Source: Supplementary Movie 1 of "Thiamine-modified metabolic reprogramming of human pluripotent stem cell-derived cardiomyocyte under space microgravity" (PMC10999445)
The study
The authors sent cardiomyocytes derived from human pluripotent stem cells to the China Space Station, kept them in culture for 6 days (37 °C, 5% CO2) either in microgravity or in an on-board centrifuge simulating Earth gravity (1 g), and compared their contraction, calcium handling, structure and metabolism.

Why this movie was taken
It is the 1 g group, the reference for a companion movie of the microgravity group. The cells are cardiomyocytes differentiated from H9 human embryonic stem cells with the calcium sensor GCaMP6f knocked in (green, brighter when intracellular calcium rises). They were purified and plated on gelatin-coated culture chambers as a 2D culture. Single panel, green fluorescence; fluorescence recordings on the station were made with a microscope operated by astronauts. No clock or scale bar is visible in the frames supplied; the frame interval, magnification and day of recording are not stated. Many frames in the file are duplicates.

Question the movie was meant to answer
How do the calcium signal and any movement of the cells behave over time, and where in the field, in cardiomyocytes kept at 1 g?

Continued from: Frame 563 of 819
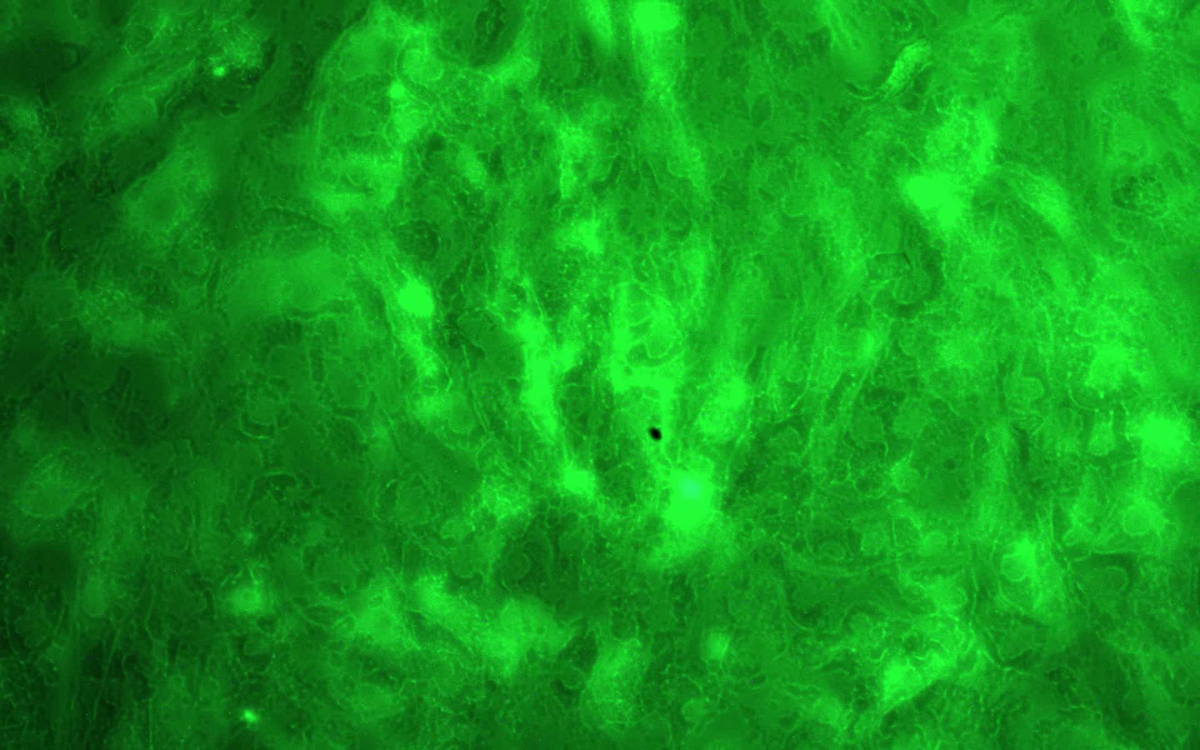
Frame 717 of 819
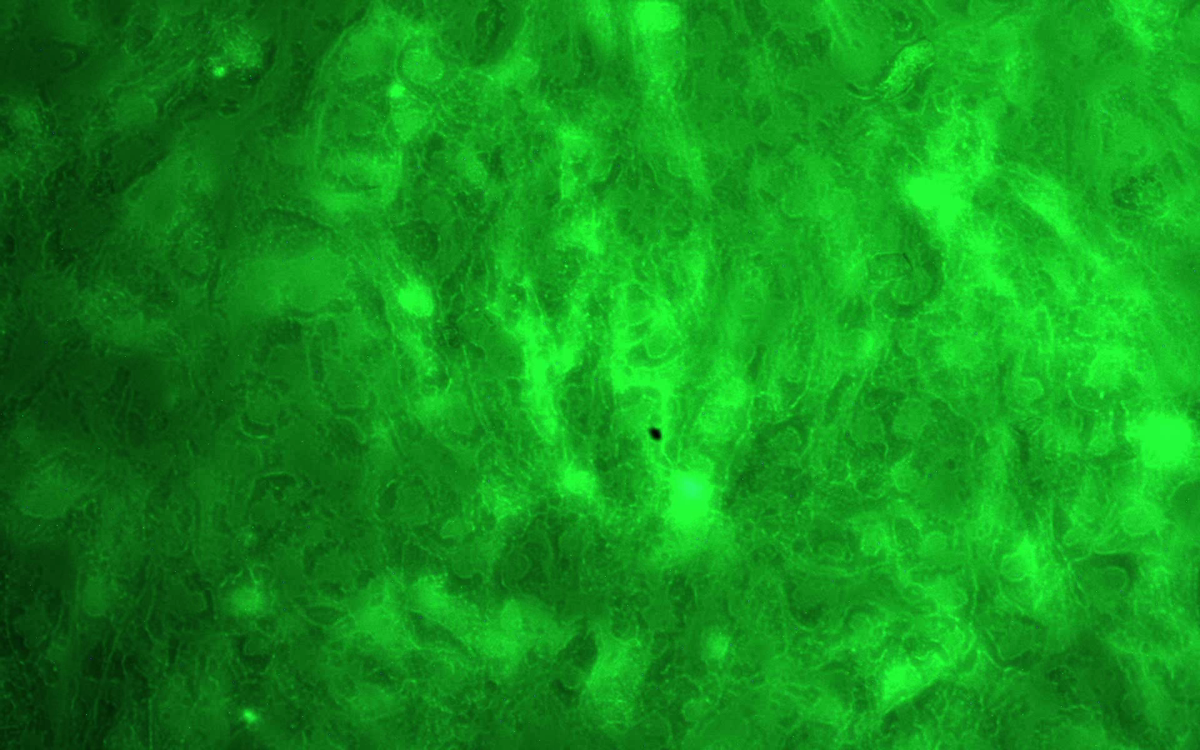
The cardiomyocytes are now caught on the upstroke of a beat, rather than just past its peak, and the order of activation shows directly. The margin cell on the brighter side is already near saturation, the dim patch below it has reached its peak level without saturating, and their neighbours have flared. The central strands are only partway up, and cells on the opposite side remain dimmer than when last caught in early clearance. Two frames earlier the margin cell and strands were all low, so calcium release is still abrupt.

This repeated order again favours excitation entering from that margin and crossing the sheet through gap junctions, though slower release in later cells could add to the lag. A cycle still takes about 20 frames: GCaMP6f signal drops steeply just after the peak, then tails to a low like that of the previous beat. The pacing site and calcium clearance therefore look unchanged over seven full beats, with the eighth now beginning. Duplicate frames limit the timing of the lag. The inward pull of the dimmer-side cells has barely begun although calcium is already high over half the sheet, as expected if force follows calcium.

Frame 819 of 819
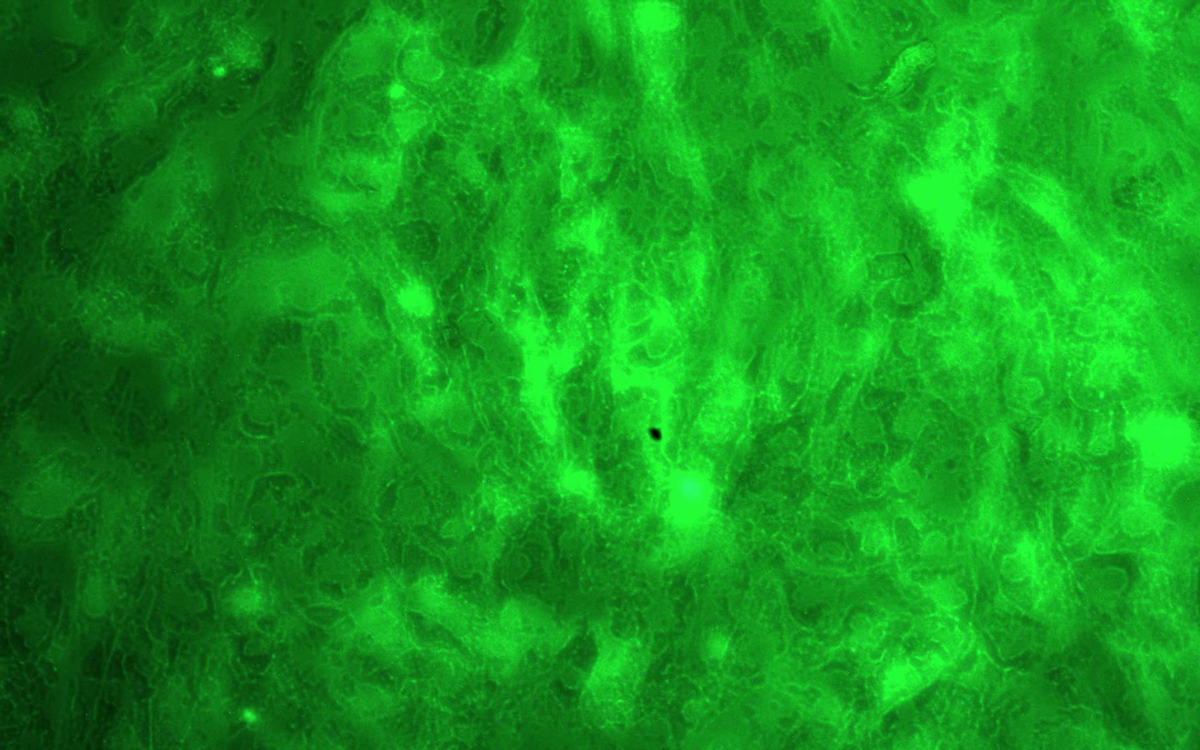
The cardiomyocytes end the recording on the upstroke of another spontaneous beat, still driven in the same order. In the last cycle, GCaMP6f signal peaks within about two frames of a similar upstroke, loses most of its height in the next six to eight, then creeps down until release restarts abruptly. The margin cell on the brighter side is low two frames before the end and is now near saturation, while the central strands are still climbing and the opposite side stays dim. Early activation near that margin with conduction through gap junctions remains the best explanation.

The interval holds five beats of roughly 20 frames, so rhythm, swing and uneven response look stable. In the lower cluster, two cells stay moderately bright between beats while adjoining cells brighten around them, so cells there differ in calcium response, resting signal or sensor level. In the last full cycle the dimmer-side cells, drawn together at the peak, are back in place while calcium is still above its low; relaxation ahead of the calcium tail is known in other stem-cell cardiomyocytes (PMC5754453). One compact, spindle-shaped cell in the brighter half does not return to place but creeps on between beats, perhaps because it is loosely attached. The contraction is real but too small to say much about force.

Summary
These GCaMP6f cardiomyocytes beat spontaneously as a coupled sheet. In each cycle, an action potential is thought to open L-type channels and trigger sarcoplasmic-reticulum calcium release, which SERCA and sodium-calcium exchange then clear. The cells start partway down one transient (frames 1–11), fire again by frame 15 and pass their peak by about frame 21. They repeat this cycle to the end, where frame 819 catches another upstroke.

The whole recording holds 41 upstrokes, one every 20.1 frames, with no pause, extra beat or change of pace. Calcium climbs within about three to six frames, loses half its height about six frames after the peak, and keeps creeping down until the next rise, so there is little true rest. The swing of each transient stays constant, so release and reuptake appear balanced. The low and the peak both rise by a similar amount, about 8% of the low. Silent and responsive cells share this rise, and the microgravity movie shows a similar one, so a background or illumination change is more likely than calcium build-up. Cells along the brighter-side margin lead, the central strands follow, and the lower cluster and opposite side come last, about two frames or a tenth of a cycle later. Gap-junction conduction probably explains this order.

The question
The movie answers the calcium part well and the movement part partly. 1 g cardiomyocytes fire regularly throughout, with a fast rise and slower fall (frames 1–21) and no fading. For location, the margin leads the strands in every complete beat, and the opposite side lags (frames 15, 717, 819). Most of the sheet joins in, but a dim patch below the strands barely responds. Movement is small but real and locked to the beat: cells on the dimmer side draw toward one point and the strands shift along their length, by a few hundredths of a cell's width at most, then return. The pull follows the calcium rise, peaks with or just after calcium, and is over before the calcium tail ends, as in other stem-cell cardiomyocytes (PMC5754453). Beat rate, decay time and conduction speed cannot be given without frame interval and scale, and clipped signal hides true amplitudes in the brightest cells. No gravity effect can be judged from this group alone.

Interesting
First, activation repeatedly starts at one margin. The bright margin cell's lead might be exaggerated by saturation, but a dim, unsaturated patch below it leads the strands nearly as much. It may hold a pacemaker, or be the first visible region reached by a wave from outside the field. I am confident of the order, not of the origin. Fast wide-field voltage imaging, with funny-current block or a gap-junction blocker, would test this.

Second, the dim patch below the strands gains only about 5% per beat while the strands gain about a third; a hazy cell beside the strands and a paler band in the kymograph lie between, at roughly 15%. Silent cells could be weakly coupled, release little calcium, be non-myocytes, or be masked by out-of-focus light. I am confident of the difference but not its cause. Confocal ratiometric imaging, a caffeine pulse and later troponin and connexin-43 staining would separate these.

Third, the strongest pull is not where the calcium signal is strongest but on the dimmer side, where it is weak. Low sensor level or focus could hide calcium there, or those cells could be more loosely attached or better organised; this is a guess. Traction-force microscopy with sarcomere imaging would test whether force is generated equally elsewhere. Separately, one compact cell in the brighter half creeps by a few per cent of its length over the recording while its neighbours return to place, so it is probably loosely attached.

